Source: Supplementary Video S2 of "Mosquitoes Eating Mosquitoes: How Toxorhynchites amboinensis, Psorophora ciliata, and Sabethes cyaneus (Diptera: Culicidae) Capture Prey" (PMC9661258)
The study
The authors use high-speed filming through magnifying optics to record how aquatic larvae of three predatory mosquito species strike at other mosquito larvae, and compare the body parts and movements used.

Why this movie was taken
It is one of five videos of Sabethes cyaneus, a facultative predator that can also live on non-prey food. The printed label says a third-instar (L3) Sabethes with a second-instar (L2) Aedes, a "strike", 2142 frames per second, 0.5x (probably magnification; not explained). The Aedes species is not given (Ae. albopictus or Ae. aegypti were used). For this species, larvae were placed together in small water-filled arenas and filmed from the side or from underneath; which view this is is not stated. Single panel, ordinary colour, no stain or marker. In the first frame the longer, paler larva is taken to be the predator. Mosquito larvae have a head with mandibles and maxillae at one end and a tapering siphon (breathing tube) at the other. No clock or scale bar; playback speed is unknown.

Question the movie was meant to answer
How do the two larvae move and make contact during a strike, and which body parts are involved?

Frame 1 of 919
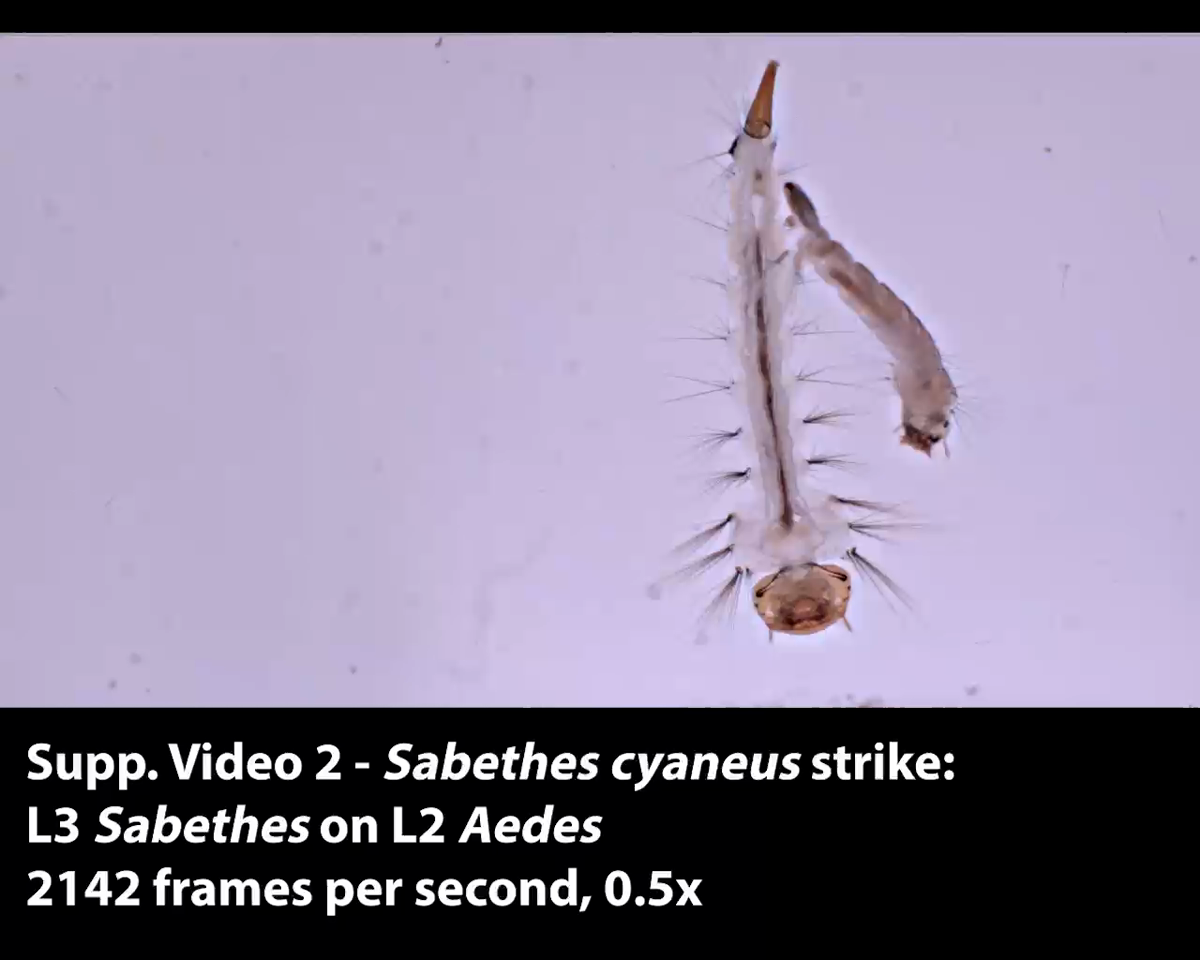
The system is a predator and its potential prey: a third-instar Sabethes and a smaller second-instar Aedes sharing still water. Each larva is a soft, legless tube in which segmental muscles act on a flexible cuticle and pressurised body fluid, so one-sided contraction bends the whole body rapidly. The hardened parts are the head capsule, which carries the mandibles and maxillae, and the siphon, which normally takes air at the surface. The Sabethes' pale, translucent body wall reveals the dark contents of its gut, and bristle tufts fringe its thorax and abdomen; in aquatic larvae, such hairs can sense touch or water movement.

Filming at 2142 frames per second should resolve which larva moves first, how the bodies bend, and whether head, trunk or siphon makes contact.

The strike has not visibly begun. The Sabethes is nearly straight, with its siphon in line with the body, while the Aedes lies gently curved beside its abdomen, facing roughly the same way. The Aedes' tail lies among or close to the predator's posterior bristles, so touch there could be a trigger, although this view cannot confirm contact. The prey is well away from the predator's mouthparts, so capture would require the Sabethes to bend sharply or somehow bring the prey toward its head.

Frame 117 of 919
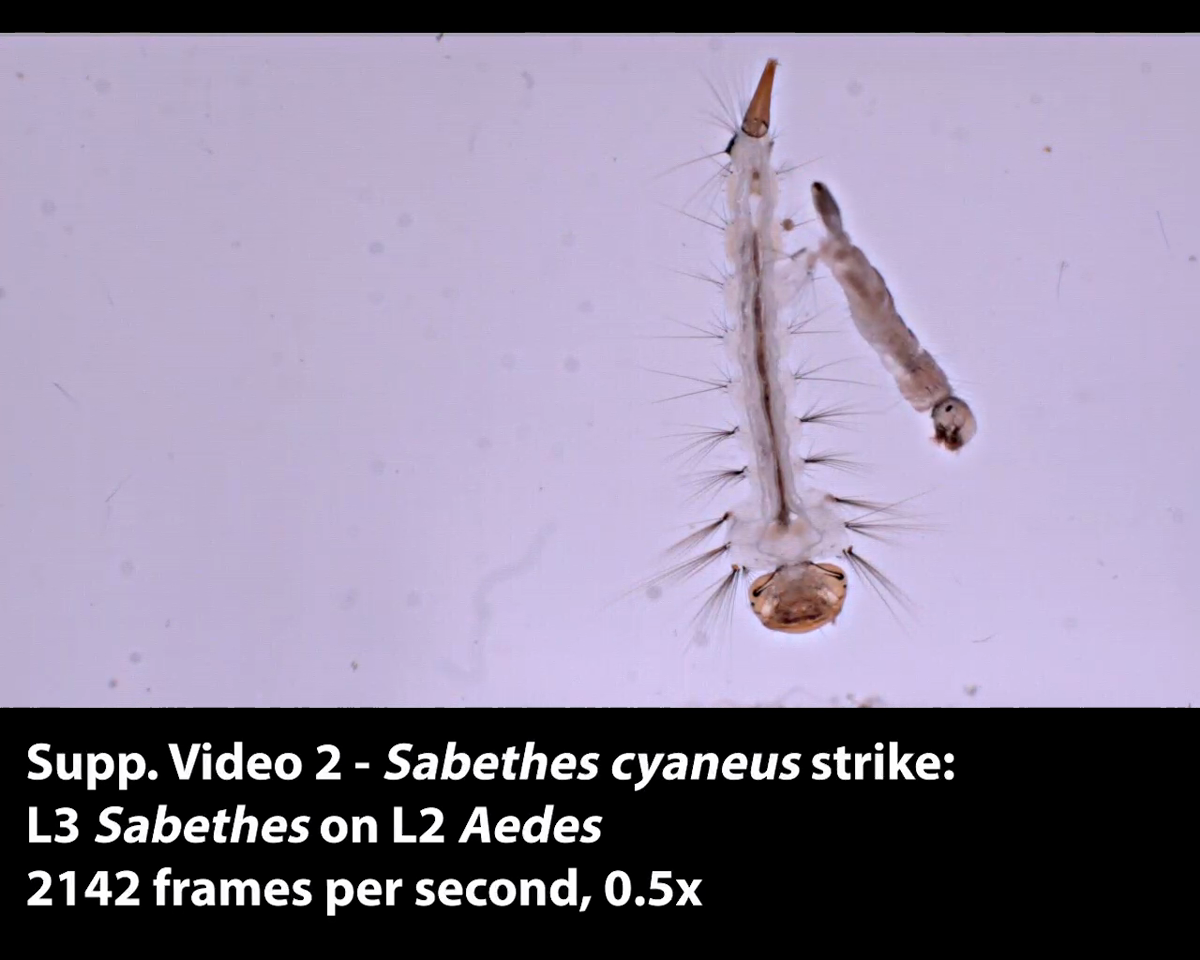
The Aedes is the first larva to bend its body, changing posture while the Sabethes holds its trunk almost straight. The prey stays in its gentle curve for roughly the first two-thirds of the interval. It then straightens and turns its front end, exposing a dark eye and a distinct neck, and its siphon swings slightly away from the predator. If every recorded frame is shown, the whole interval lasts about 54 ms and the visible turn less than about 20 ms.

This speed suggests active muscle, with the curved side lengthening as the opposite side shortens and the body rolling on its long axis. It could be ordinary wriggling or the start of an escape; the frames cannot say which. The pale lobe beside the Aedes' siphon, probably its anal segment, still lies close to the Sabethes' abdomen, so the prey's movement could disturb the predator's bristles and cue a strike.

The Sabethes is not completely still. Two short rods at the front corners of its head, probably its antennae, stand out at first and then shrink until almost hidden, one of them before the prey turns. Its head is probably tilting slowly on the neck, or the antennae are folding; this is no strike, and it shows that small head movements occur without the prey's turn as a trigger.

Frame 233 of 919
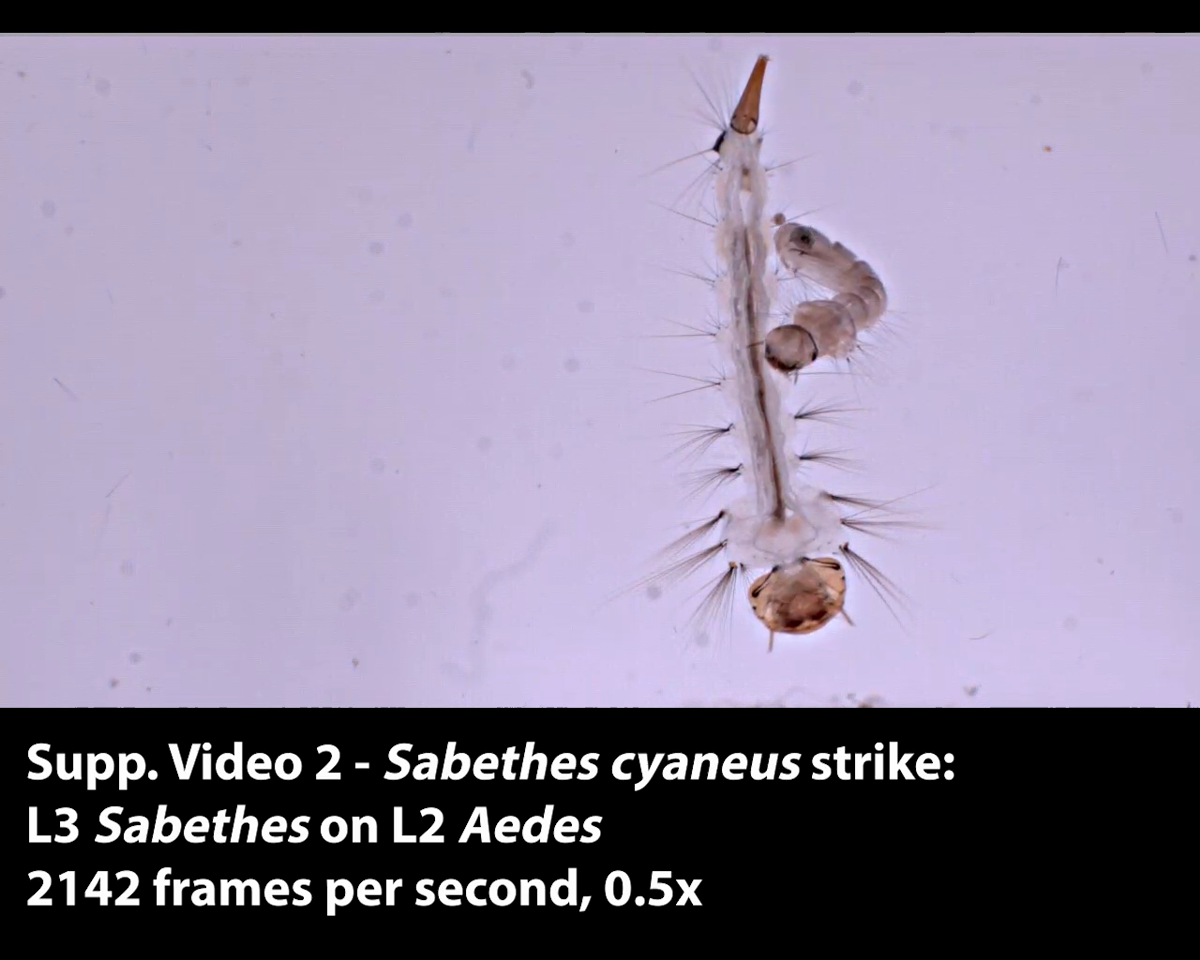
The Aedes contracts one side of its body strongly and folds from nearly straight into a tight C, bringing its own head to the predator. Most of the bend forms in about 20 ms; the head then moves more slowly until it overlaps the Sabethes' mid-abdomen, so contact is likely but depth could mislead. The tail curls and rolls too, leaving the siphon almost end-on. This fits the side-to-side flexing by which mosquito larvae swim, and its direction weakens the idea of a well-aimed escape.

The Sabethes now begins to respond. The two slender rods at the front corners of its head, probably antennae, reappear around mid-interval and lengthen again, so the head is probably tilting back on its neck; toward the end it also starts to turn toward the prey's side. They are too plain, and too constantly present, to be read as opening maxillae, and no mouthpart opening is visible. Over the same second half, the rear abdomen and siphon drift away from the prey by roughly one-eighth of the siphon's length, too little to separate early muscle bending from a push by the Aedes or its water flow. The head and tail changes begin too close together to be ordered. Both come as the prey's fold brings it nearer, which fits sensing of the disturbance, although the cue is not visible.

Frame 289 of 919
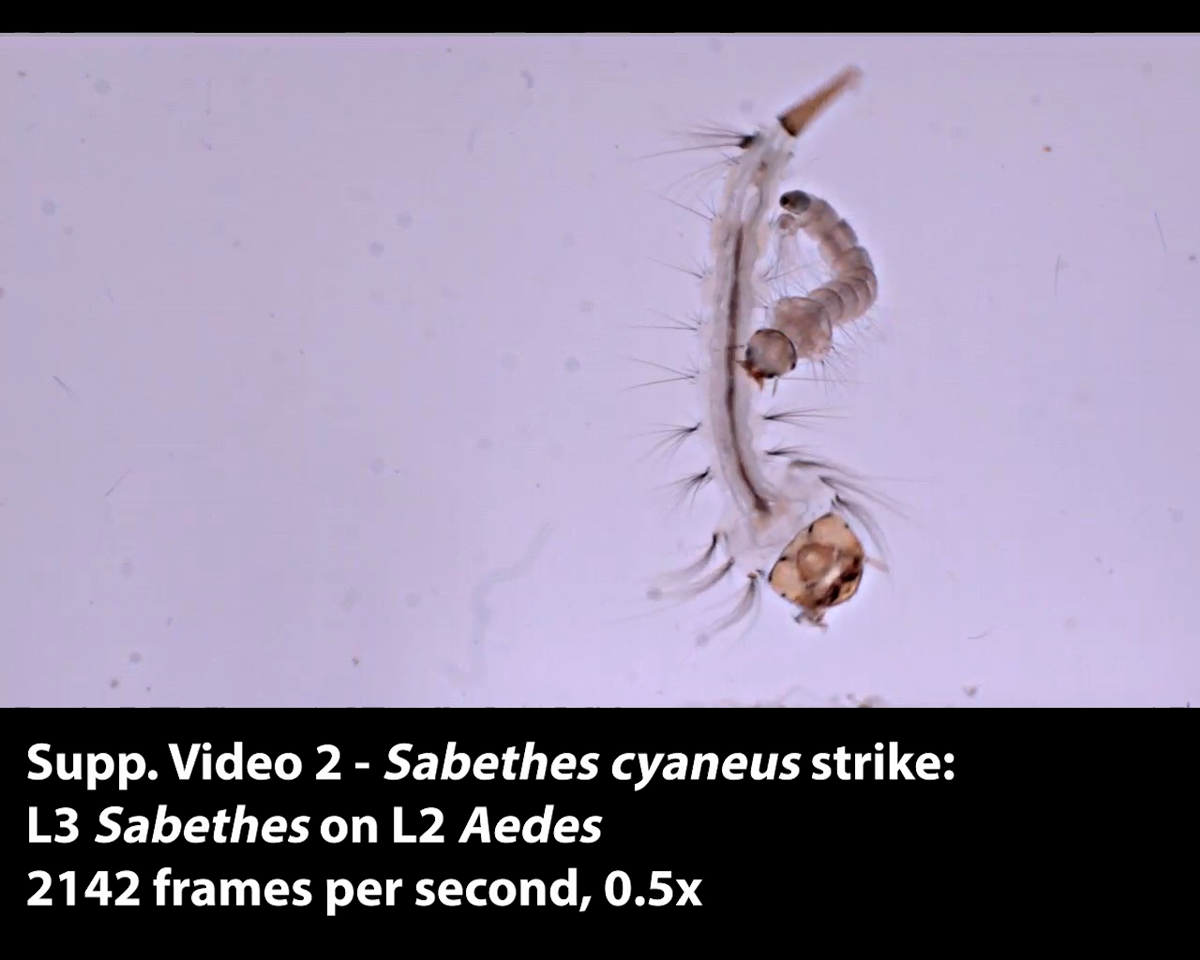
The Sabethes aims its head, then launches its strike, bending its whole body toward the side where the Aedes lies. For most of these roughly 26 ms the trunk stays nearly straight while the head turns steadily, by about 20°, toward the prey's side; the mid-abdomen meanwhile eases away from the prey. Then, in about 4 ms, head and thorax swing toward the prey's side, the siphon swings the same way, and the mid-abdomen bows outward. Longitudinal muscles on the prey's side are probably shortening along much of the trunk. Without a foothold, a larva swinging both ends one way must recoil in the middle, so this shape points to active bending rather than a push from the Aedes. The thoracic bristles bend and trail, showing water drag on the fast-moving front end.

Mouthparts open with the bend, not before it: in about the last 1–2 ms a tufted process unfolds at a front corner of the head, beside the antenna. It is probably a maxilla or mouth brush.

The Aedes only loosens its tail curl slowly, its head still beside the predator's abdomen, with no visible escape. Prolonged closeness there could have supplied a touch cue. The predator's mouthparts are spreading but remain far from the prey.

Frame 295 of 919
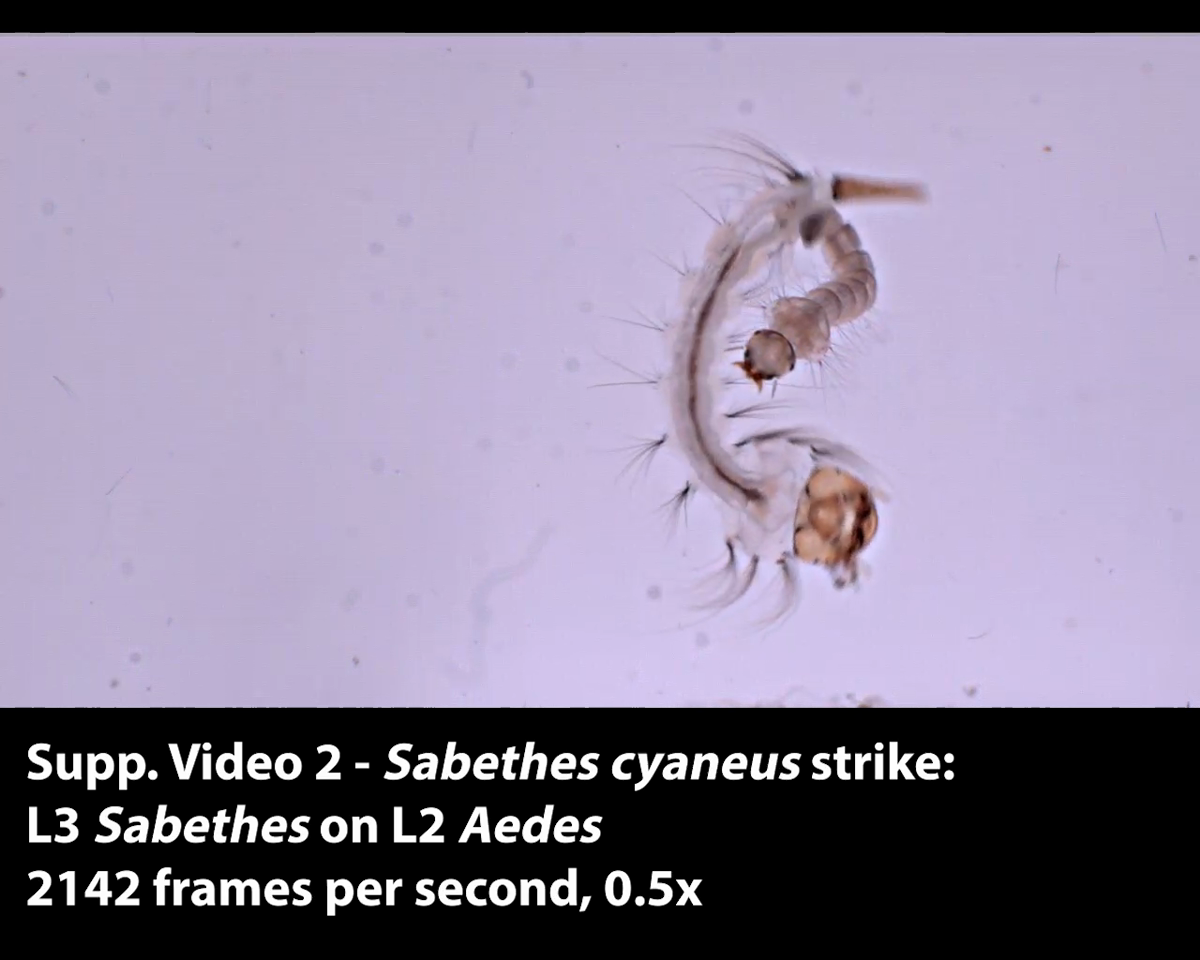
The Sabethes deepens its strike by curling both ends around the prey, turning the shallow bow into an open C within about 3 ms if every recorded frame is shown. The siphon swings through roughly 40 degrees until it juts out almost crosswise beyond the Aedes' tail, while head and thorax turn farther toward the prey's side. The opposite bow of the mid-abdomen also grows, as expected if muscles shorten along one flank and the body recoils in water.

That recoil opens a gap beside the Aedes' head, which stays where it was, so the prey was not gripping the predator there. The predator's last abdominal segments now overlap the prey's tail, which shifts slightly the way they sweep. Contact or pushed water could do this; the rest of the Aedes holds its curl, showing no escape. The tail is thus the predator part nearest to engaging the prey and could sweep it headward, while the mouthparts remain far off and directed away from it.

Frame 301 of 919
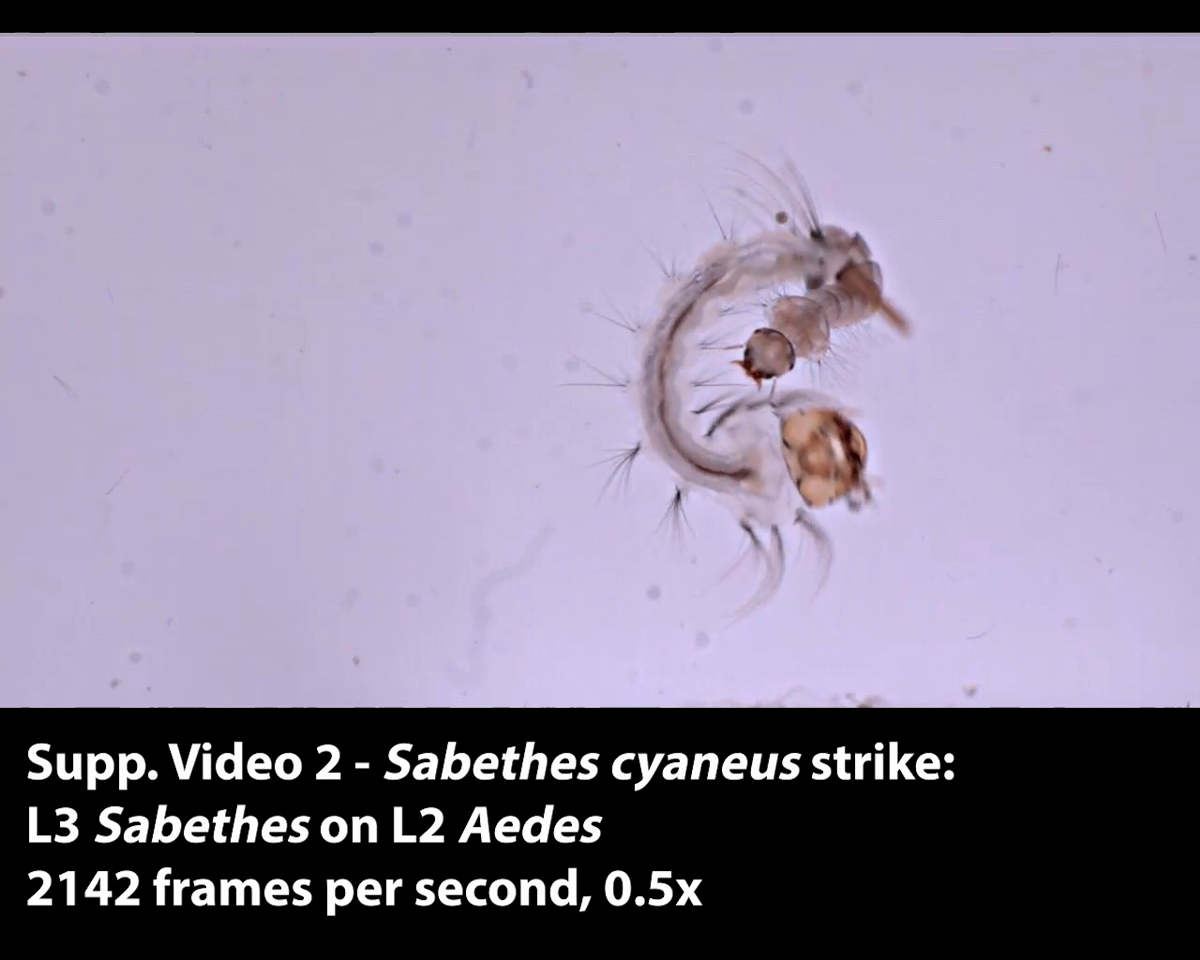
The Sabethes tightens its C into a hook around the Aedes, bringing its own head and tail closer together. The siphon swings about 45° farther, and the last abdominal segments now cross the prey's abdomen. The head and thorax travel toward the prey as the mid-abdomen bows farther outward, consistent with continued muscle shortening along the inner flank. Near-repeated postures make the exact speed uncertain.

The Aedes' head and thorax remain almost stationary, and its front abdomen keeps its curve. The dark cone at its rear, probably the siphon, moves headward with the predator's tail, suggesting contact or pushed water there. The rest has not been swept along: the predator's tail is passing across the prey, perhaps partly at another depth, so a firm hold is not shown. The Sabethes' mouthparts are closer but still point past the prey. The visible engagement remains at the tail, with no bite or active escape.

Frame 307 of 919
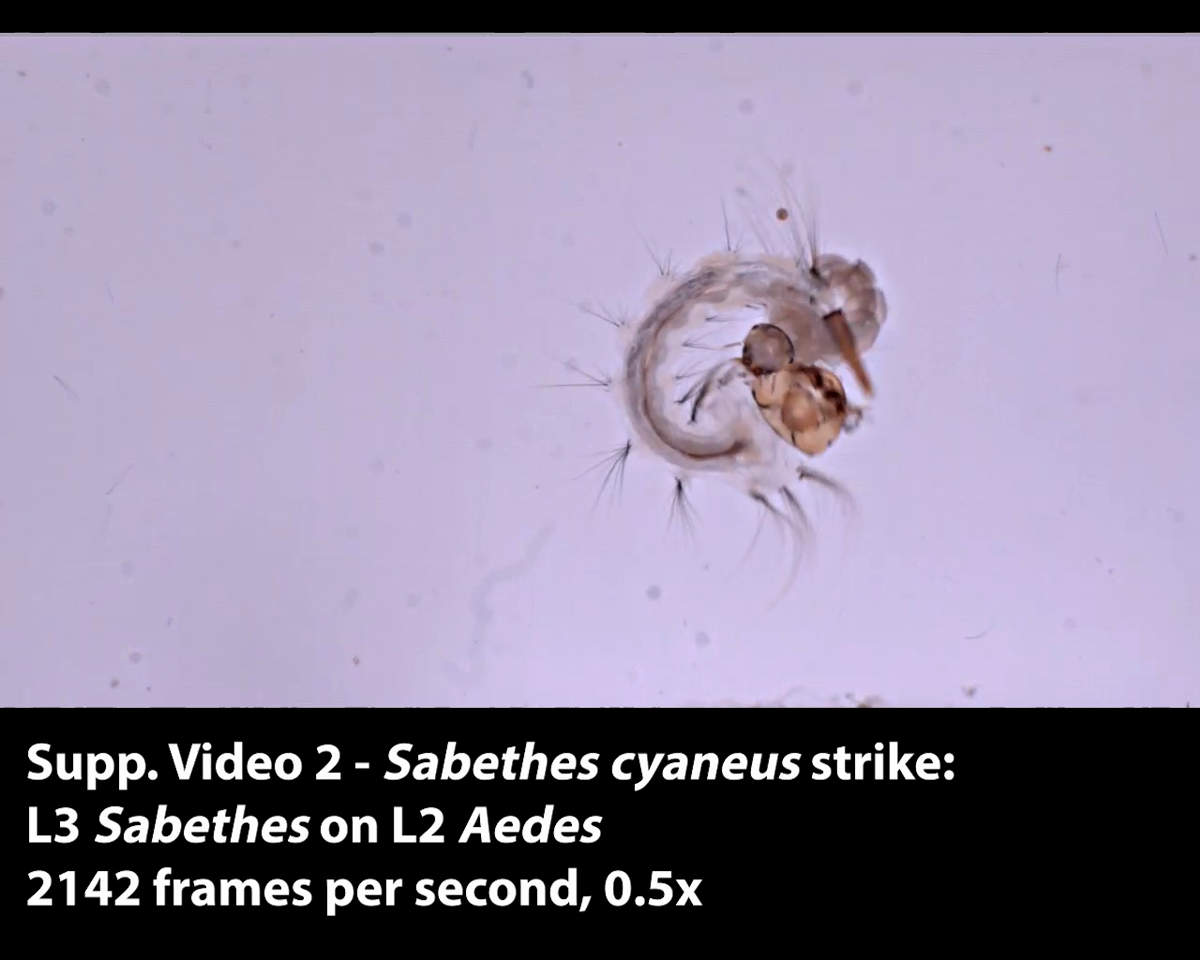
The Sabethes closes its hook almost into a ring, bringing its head to the prey's while its tail end presses in from the opposite side. The head advances steadily and the siphon turns about another 15–20°, so that its tip nears the predator's own mouthparts. The mid-abdomen still bows outward, consistent with continued shortening of the inner-flank muscles and recoil in the water.

The Aedes' curled rear abdomen now shifts toward its own head, roughly with the predator's tail. This strengthens the case that the tail end sweeps or pushes the prey forward, directly or through water, although overlap hides any grip. The prey's head barely moves even as the side of the predator's head capsule reaches or crosses it, so they may be just touching or at different depths. The predator's mouthparts still face past the prey, and neither a bite nor an active escape is visible.

